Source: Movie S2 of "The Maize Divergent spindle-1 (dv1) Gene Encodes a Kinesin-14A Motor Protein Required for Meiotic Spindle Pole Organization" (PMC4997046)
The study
The authors study dv1, a classic maize mutant affecting male meiosis. They look for the gene responsible and compare wild-type, heterozygous (dv1-1/+) and homozygous (dv1-1) plants using fixed and living male meiocytes.

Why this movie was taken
It collects additional live recordings used in the analysis. After a title card, eight separate meiotic division events are shown in succession, so cells and clock change between clips. Meiocytes were extruded from immature tassels into culture medium. White is CFP-tagged β-tubulin (microtubules); blue is SYTO12, a DNA dye (chromosomes). The study imaged all three genotypes, but the caption does not give the genotype of each clip. Widefield fluorescence, 63x oil objective; images were captured in 3D over a 20 µm Z range with 1 µm steps. Each movie frame represents 5 min; a clock is printed at upper left. Scale bars 10 µm.

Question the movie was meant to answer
How do the spindle microtubules and the chromosomes behave over time in living meiocytes, and does this differ from cell to cell?

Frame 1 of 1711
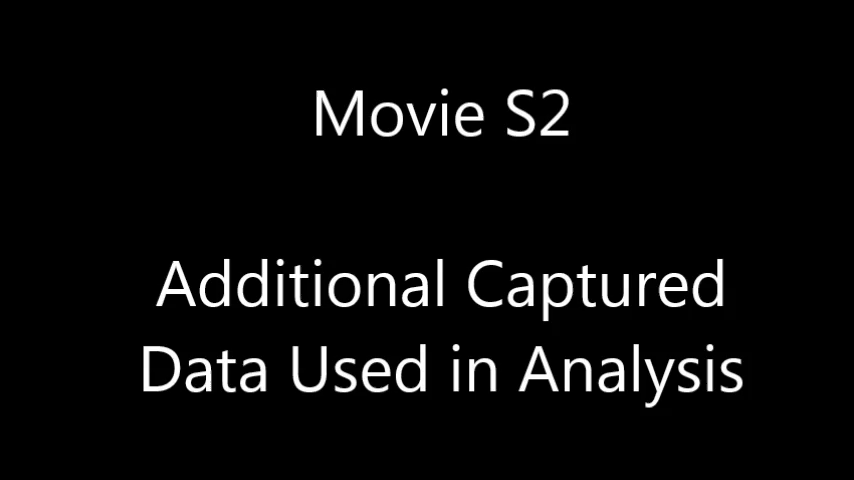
The system is the maize male meiocyte, the diploid cell in the anther that divides twice to make four haploid microspores. Its working parts here are the microtubules, reported by CFP-β-tubulin, and the chromosomes, stained with SYTO12. Plant meiocytes have no centrosomes. In earlier work on maize, microtubules gathered around the chromosomes after nuclear envelope breakdown, and motors and crosslinkers sorted them into a bipolar array and drew their minus ends together into poles. Kinetochore fibres then align the chromosomes and pull them apart. In anaphase I homologues separate, and in anaphase II sister chromatids do. A phragmoplast, a microtubule array that guides new wall material, then builds the partition between daughters.

Classic studies of fixed dv1 meiocytes described spindles whose poles stay splayed, so the mutation probably affects pole focusing. Live recording can test when poles form, whether they hold their shape, and whether chromosomes still segregate on time. The caption does not assign genotypes to the clips, and a broad or focused pole cannot by itself identify a mutant or wild-type cell.

No cell is visible yet, as this is only the title card, so the stage of division and spindle state remain unknown until the first clip.

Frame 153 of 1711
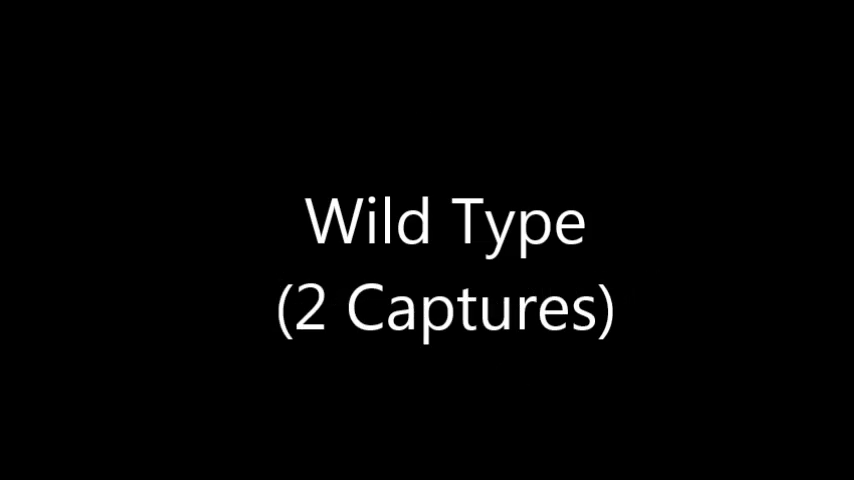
The next two meiocytes carry working Dv1, so they will set the reference for how a maize spindle normally forms its poles and moves its chromosomes. The card labels them as two wild-type captures, supplying the genotype that the caption leaves out.

In earlier work on plants, the spindle tapered as minus-end-directed motors of the kinesin-14A group drew microtubules together without centrosomes, and losing one of these motors broadened the poles of Arabidopsis meiotic spindles (PMC9380777). These cells should show how tight that convergence gets, how steady it stays through metaphase, and how long anaphase takes. Any difference between the two will indicate normal cell-to-cell variation, although two cells sample it poorly and a difference could also come from division stage (meiosis I or II) or from culture. No cell is in view yet, so nothing about spindle behaviour has been shown.

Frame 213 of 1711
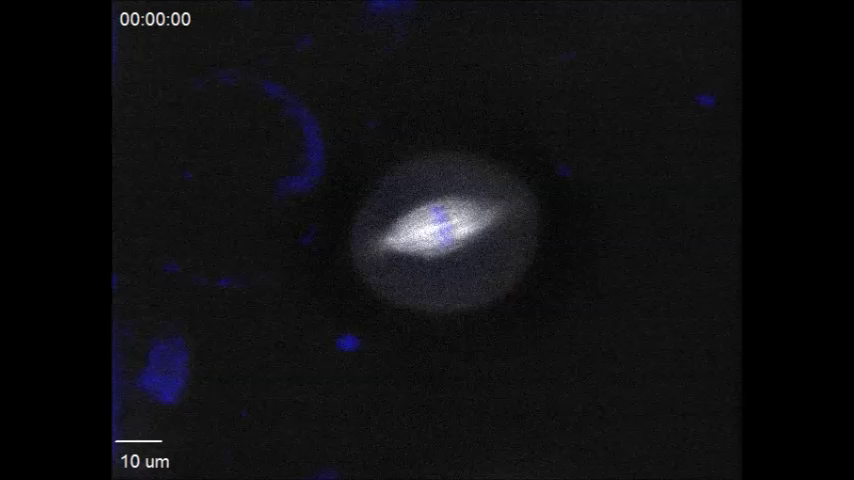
The first wild-type meiocyte is at metaphase, with its spindle already bipolar and its chromosomes held at the midzone, so pole formation happened before the clip began. The cell is a single rounded body about 40 µm across with no partition or sister cell, which makes this most likely metaphase I, with paired homologues under tension from opposite poles.

CFP-β-tubulin is concentrated in a spindle roughly 25–30 µm long, with only diffuse signal in the cytoplasm, suggesting that most assembled microtubules are in the spindle. The fibres converge on both sides, consistent with minus ends being gathered without centrosomes. One pole is sharply tapered; the other fades more gradually, perhaps because it tilts out of focus or is less tightly gathered. SYTO12 marks a compact band across the spindle's middle, so the chromosomes are well aligned and no separation has started. This single time point cannot show how long the poles stay focused.

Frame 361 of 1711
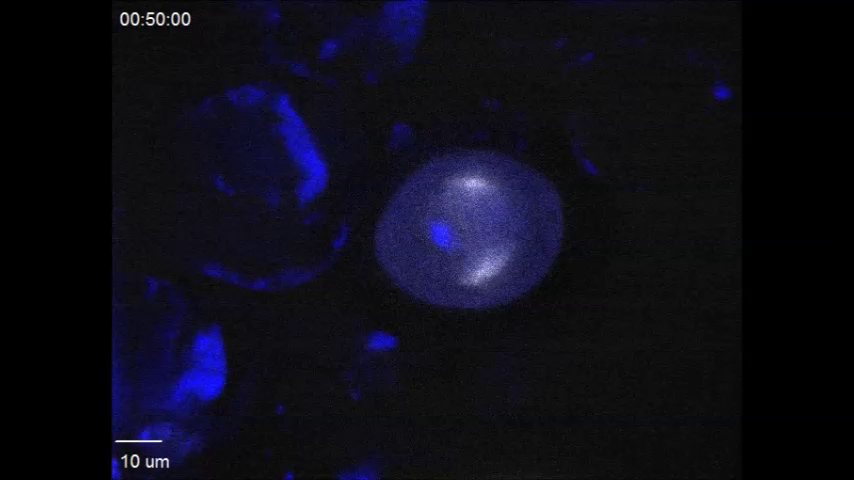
The wild-type meiocyte has separated its chromosomes and moved into cytokinesis, rebuilding its spindle into a phragmoplast. Anaphase had begun by 5 min, with two SYTO12 sets about 7 µm apart inside a spindle still tapered at both ends, so the poles stayed focused as separation started. By 10 min the sets were already about 16 µm apart, and they then held that spacing to within 1–2 µm.

As the polar microtubules thinned, CFP-β-tubulin concentrated between the sets, first as a small cluster and by 25–30 min as a widening disc. By 40 min its centre had dimmed, and by 50 min two bright edges remain, probably a ring seen in section. This fits microtubules disassembling where the cell plate has been laid down and persisting at its growing rim, although the plate itself is unlabelled. The edges moved from about 15 µm apart at 40 min to 19 µm at 45 min and then hardly farther, still several micrometres from the cortex. One chromosome set has faded, most likely by leaving focus.

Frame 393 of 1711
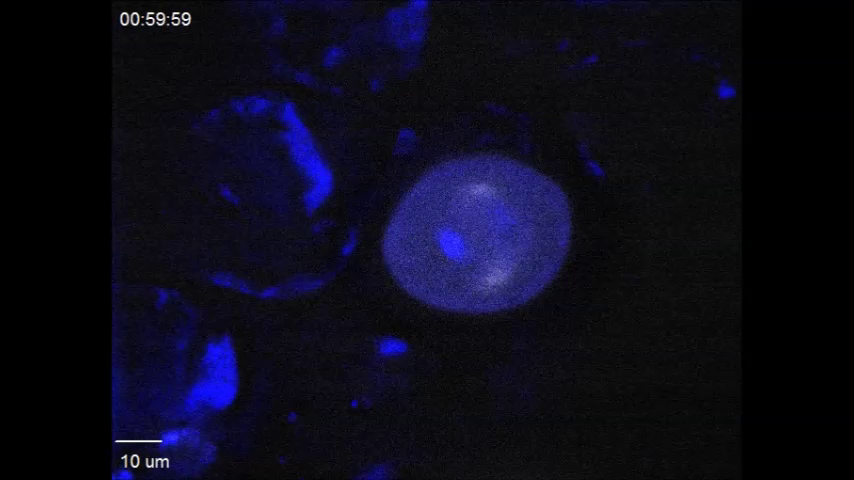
The phragmoplast is losing microtubules before its rim has visibly reached the cell edge. Between 50 and 60 min both CFP-β-tubulin edges shrink and dim stepwise, yet they stay about 19 µm apart, each still roughly 8 µm from the cortex. The outward growth seen earlier has therefore stopped.

In other plant cells, a phragmoplast expands by losing microtubules behind the plate's rim and assembling new ones ahead of it. Here loss probably now outpaces assembly, so completion of the partition is not shown. Stress from culture or repeated illumination could have stalled it; bleaching or focal drift could add to the dimming. A wild-type cell in the companion recording also slows at a span of about 15–16 µm, so this cell is not unique. The cytoplasmic haze brightens, but mostly in the SYTO12 channel, so it is not good evidence of released tubulin.

The in-focus chromosome set looks larger, about 28 µm² against 18 µm² at 50 min. It could be starting to decondense, but SYTO12 is bright enough to saturate the display here, which would also broaden it. The other set is faintly visible again about 13 µm away, supporting the view that it had left focus.

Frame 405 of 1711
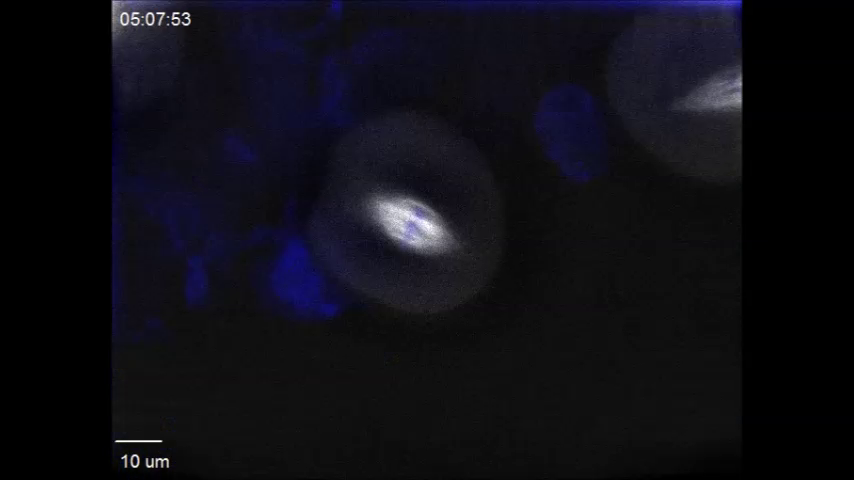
The second wild-type meiocyte is now in view, also at metaphase with a bipolar spindle already built, so the first cell's cytokinesis was never followed to completion. This cell is a single undivided body about 42 µm across, again most likely in metaphase I. The clock reads over five hours, so if it counts from the start of recording, this cell still maintains a robust spindle after long imaging.

CFP-β-tubulin marks a spindle about 24 µm long, resolved into streaks that are probably kinetochore fibres and bundles running between the chromosomes. SYTO12 is weak but lies in a few patches across the spindle's middle, consistent with aligned chromosomes that have not separated. One pole tapers to a narrow tip while the other is blunter, as in the first cell, so some asymmetry probably falls within normal variation, though tilt could exaggerate it. A neighbouring meiocyte also has a tapered spindle, consistent with the near-synchronous division known within maize anthers.

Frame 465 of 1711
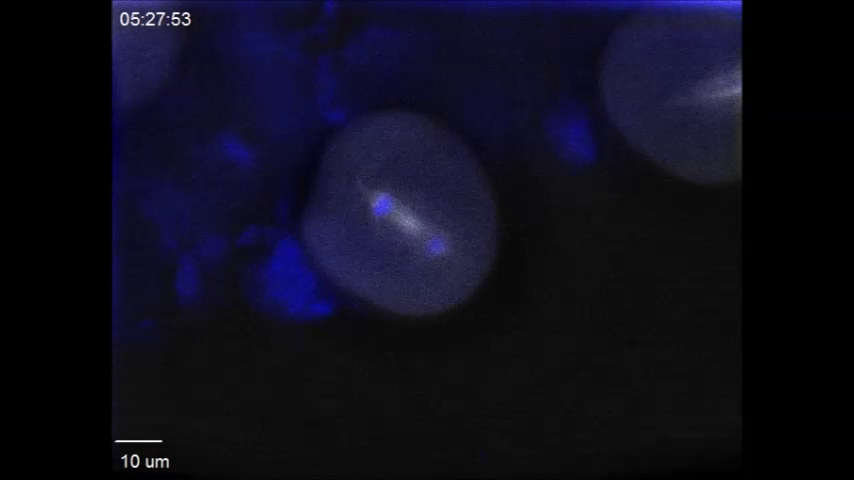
The second wild-type meiocyte has pulled its chromosomes apart and begun converting its spindle into a midzone array. After 5 min the SYTO12 patches had stretched along the spindle axis, as expected if chromosomes were just parting. By 10 min two sets lay about 11 µm apart, and by 20 min about 14 µm, so most separation was quick and then slowed, much as in the first cell. Over the first 10 min the spindle lengthened by only about 4 µm, from 22 to 26 µm, suggesting that shortening kinetochore fibres did most of the work and spindle elongation a smaller part.

Both poles were tapered at 10 min. The one that looked blunt at metaphase even drew out into a thin tail by 15 min, so its bluntness was temporary or due to tilt, not a fixed asymmetry. CFP-β-tubulin then faded at the poles and persisted between the compact sets, probably as an early phragmoplast. The neighbour's spindle dims too, so bleaching or display scaling may exaggerate the overall microtubule loss.

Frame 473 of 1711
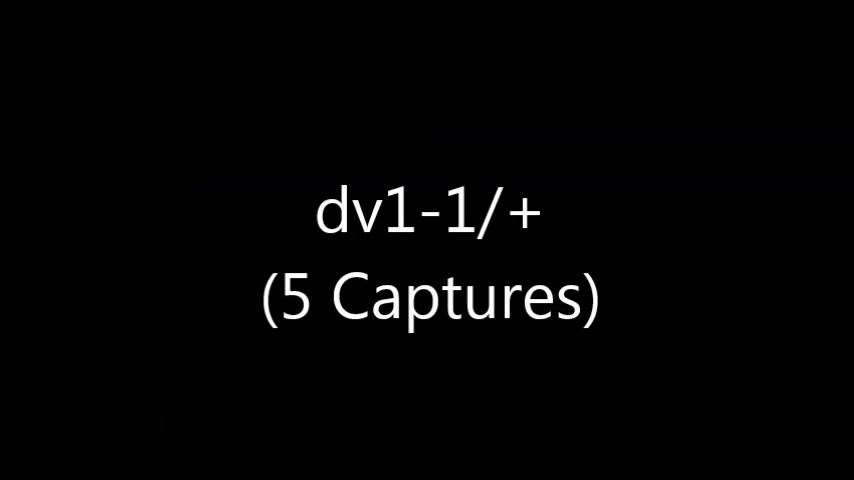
The next five meiocytes carry one mutant and one normal copy of Dv1, as the card states, so they test whether a single working copy is enough to gather and hold spindle poles. The mutation has classically been treated as recessive, so these cells should resemble wild type if half the usual Dv1 product suffices. Splayed or unstable poles would instead suggest dosage sensitivity, or a defective product that interferes with the normal one. If Dv1 acts as a multi-subunit motor, mixed complexes could do this, but that is a guess.

The two wild-type cells provide a small reference: poles tapered by early anaphase, chromosome sets about 14–16 µm apart within 15–20 min, and then microtubules persisting in the midzone. The second wild-type clip ended at that stage, so its partition was never shown. No heterozygous cell is visible yet, and any difference must exceed the tilt and temporary bluntness already seen in wild type.

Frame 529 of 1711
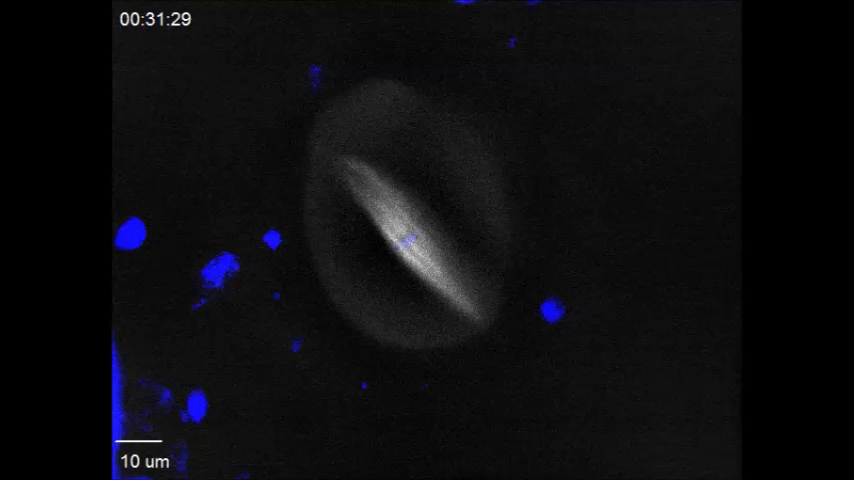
The first heterozygous meiocyte is at metaphase, with a bipolar spindle that has already gathered its microtubules toward two ends, so one normal copy of Dv1 has not prevented pole formation here. SYTO12 labels a short, faint band almost exactly midway between the poles. The chromosomes in this view are therefore aligned, held by roughly balanced pull from both sides. The undivided cell again suggests meiosis I.

The spindle is unusually long and slender: CFP-β-tubulin extends about 45 µm, against roughly 24–30 µm in the two wild-type cells, and one tapered pole comes close to the cortex. The opposite pole is slightly broader and fainter, which could reflect tilt. The cell is also larger, about 44 by 57 µm, so cell size or flattening in culture may explain part of the length. Reduced Dv1 could instead weaken inward forces that limit spindle length, but that is a guess from a single cell. No chromosome separation has begun.

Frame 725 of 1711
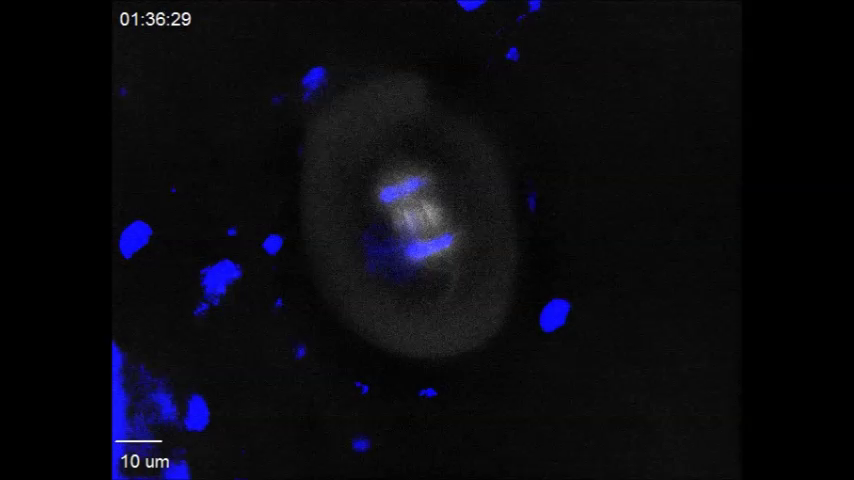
The heterozygous meiocyte has divided its chromosomes cleanly and begun turning its spindle into a phragmoplast, so one normal copy of Dv1 supports wild-type-like segregation here. The chromosomes stayed aligned for at least 30 min while the spindle turned by roughly 12° and both ends drew out thinner. Anaphase began between 1:01 and 1:11. The SYTO12 sets were about 5 µm apart at 1:11, 13 µm at 1:21 and 14 µm at 1:36, matching the fast-then-slow pattern in wild type.

The extra spindle length did not carry the chromosomes farther: they stopped well short of the original tips. Kinetochore fibres probably end nearer the chromosomes, while the long tails are other microtubules. Those tails then disassembled, one end becoming blunt and the other a curled strand near the cortex by 1:21. CFP-β-tubulin now persists mainly as bundles between two compact sets, an early phragmoplast. Late blunting is therefore probably normal pole disassembly, not failed focusing.

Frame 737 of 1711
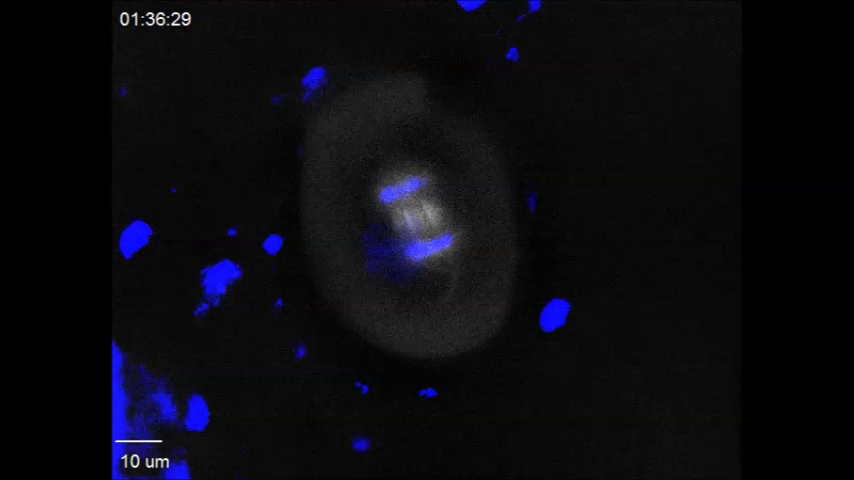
The heterozygous meiocyte has not advanced, because the clock still reads 1:36:29 and the same time point is being held. The unchanged chromosome spacing and midzone bundles therefore say nothing about whether the early phragmoplast is stable or stalled.

The held view does call for some caution about my word "cleanly". SYTO12 marks two compact sets with no distinct chromosome left between them, but a faint, diffuse patch lies beside one set and a weak trace overlaps the midzone microtubules. These are probably out-of-focus dye or cytoplasmic staining, though a small amount of chromatin above or below this plane cannot be excluded. Growth of the phragmoplast toward the cortex and completion of the partition have not been shown in this cell.

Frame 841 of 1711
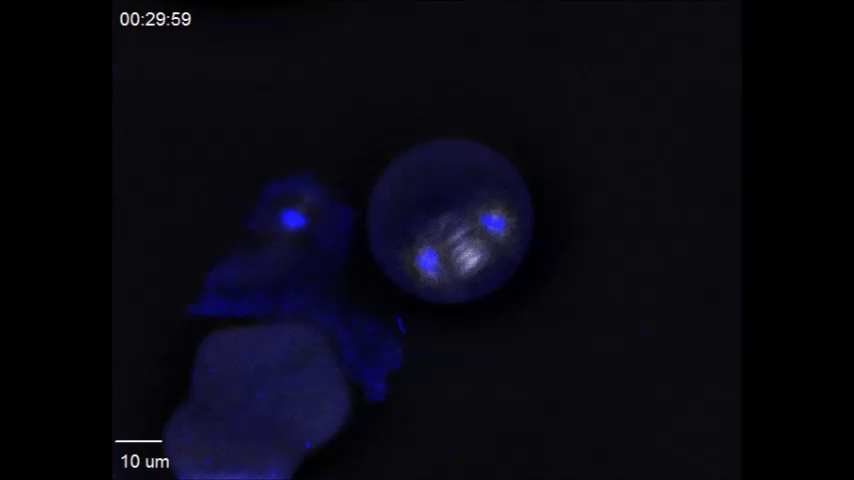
The second heterozygous meiocyte, in an undivided cell about 36 µm across, goes from metaphase through fast anaphase and then builds an off-centre phragmoplast. At the clip's start its chromosomes are still aligned at the midzone, and anaphase begins within the next 5 min. The spindle spans almost the whole cell throughout this step, bowed with its tips bent along the cortex, so a long spindle in a small cell probably buckles. The SYTO12 sets are about 13 µm apart at 5 min and roughly 20 µm at 10 min, then fall back to about 15–16 µm by 15 min and stay there. This overshoot, larger than in the earlier cells, could be elastic recoil as outer fibres disassemble, though tilt could contribute.

CFP-β-tubulin at 10 min is concentrated around the two sets, with tapered fibres slanting toward one side of the cortex and little directly between them. By 20 min faint fibres bridge the gap, and by 30 min bright parallel bundles fill it. Here the phragmoplast is therefore probably assembled largely from new or reorganised microtubules, not just spindle remnants that persisted. Its strongest bundles lie on the nearer cortical side, so expansion may be lopsided.

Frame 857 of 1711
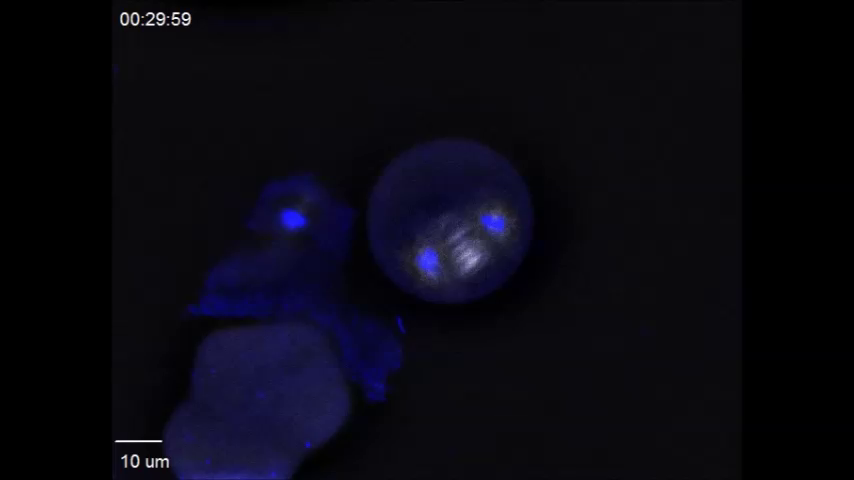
The second heterozygous meiocyte has not advanced: the clock stays at 29:59 because the clip's last time point is being held, so the unchanged phragmoplast is not evidence of a stall.

The held view does support assembly of new midzone microtubules. The CFP-β-tubulin bundles are short, roughly 6–7 µm, and lie parallel to the division axis, with dimmer gaps between them and the two chromosome sets. They are therefore not simply fibres stretched from one set to the other. A faint tubulin halo remains around each set, perhaps microtubules nucleated near the re-forming nuclei, though no nuclear envelope is labelled.

The array ends about 5 µm from the nearer cortex but some 16 µm from the far one. A partition would probably reach the near side first, but the clip ends before any expansion or completion is shown.

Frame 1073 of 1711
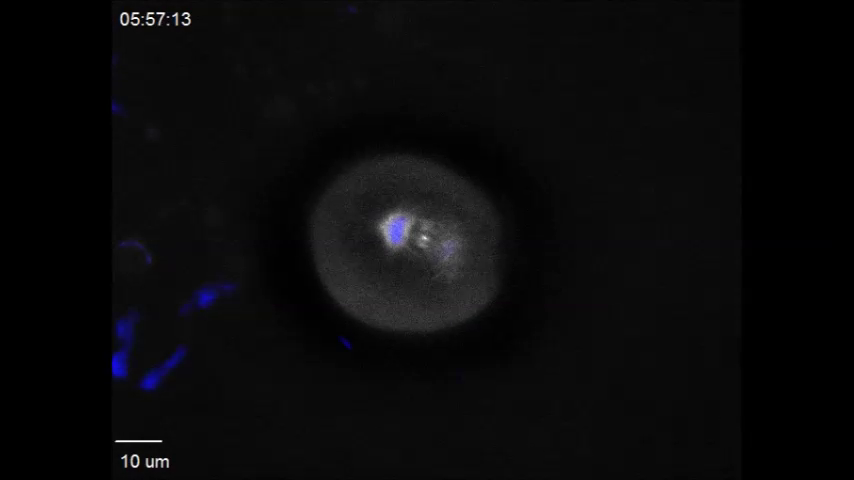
The third heterozygous meiocyte separates its chromosomes from a short, broad spindle whose poles are not tightly gathered in this view. For at least 20 min, CFP-β-tubulin marks a barrel about 15 µm long, with several near-parallel bundles ending side by side and SYTO12 patches among them. Reduced Dv1 could weaken pole gathering, but this spindle is probably tilted, since the second chromosome set later appears faint and out of focus, and tilt would shorten and blunt it.

By 5:32 the spindle has lengthened and its fibres have stretched toward the fainter side, suggesting anaphase began after 5:17. By 5:42 one compact set sits inside a tubulin cap, with thin fibres trailing to the other, roughly 12–15 µm away, a wild-type-like spacing. Blunt poles therefore did not prevent separation, although its accuracy cannot be judged with one set defocused.

At 5:57 a small tubulin cluster lies between the sets, probably an early phragmoplast like the first wild-type cell's.

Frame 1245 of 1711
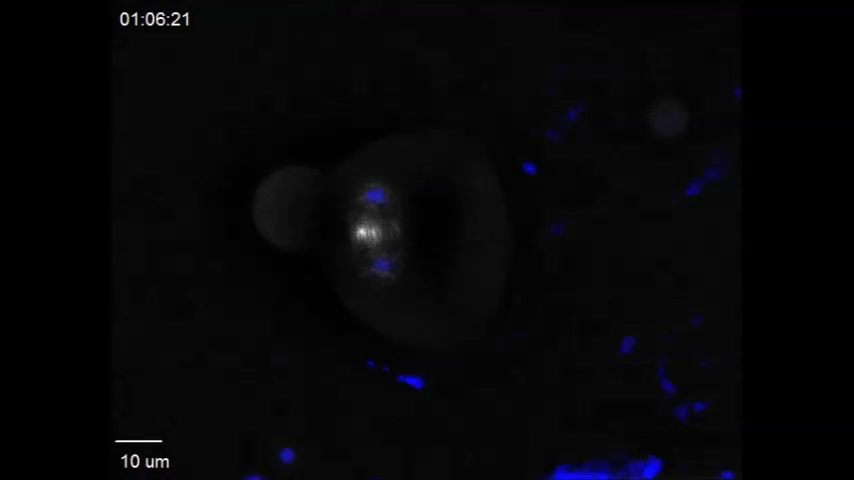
The fourth heterozygous meiocyte completes most of its chromosome separation within 10 min, lets the sets fall back a little, and replaces its spindle with a phragmoplast. At 36 min its spindle spans nearly the whole cell, about 40 µm, tapering at both ends around a tight SYTO12 band. The sets are 6 µm apart by 41 min, 15 µm by 46 min and 19 µm by 51 min, joined by long CFP-β-tubulin bundles, while about half the microtubules at 46 min are still poleward of the chromosomes. As in the first heterozygote, the chromosomes stop well short of the original tips.

By 56 min the long bundles have given way to short ones midway and the polar arrays have collapsed into caps. The sets return to 17 µm, then to 15 µm by 1:01, as in the second heterozygote, so recoil once interzonal fibres disassemble is again plausible. By 1:06 the midzone bundles widen to about 10 µm. Anaphase bundles probably seed the array, and new microtubules broaden it. The third heterozygote's midzone cluster also widened by 6:12, supporting its identity as a phragmoplast.

The cell also extrudes a bleb, reaching roughly 18 µm, probably cytoplasm pushing through a weak point in its wall under culture stress. Division continues meanwhile, but dimming throughout the cell prevents judging total microtubule loss.

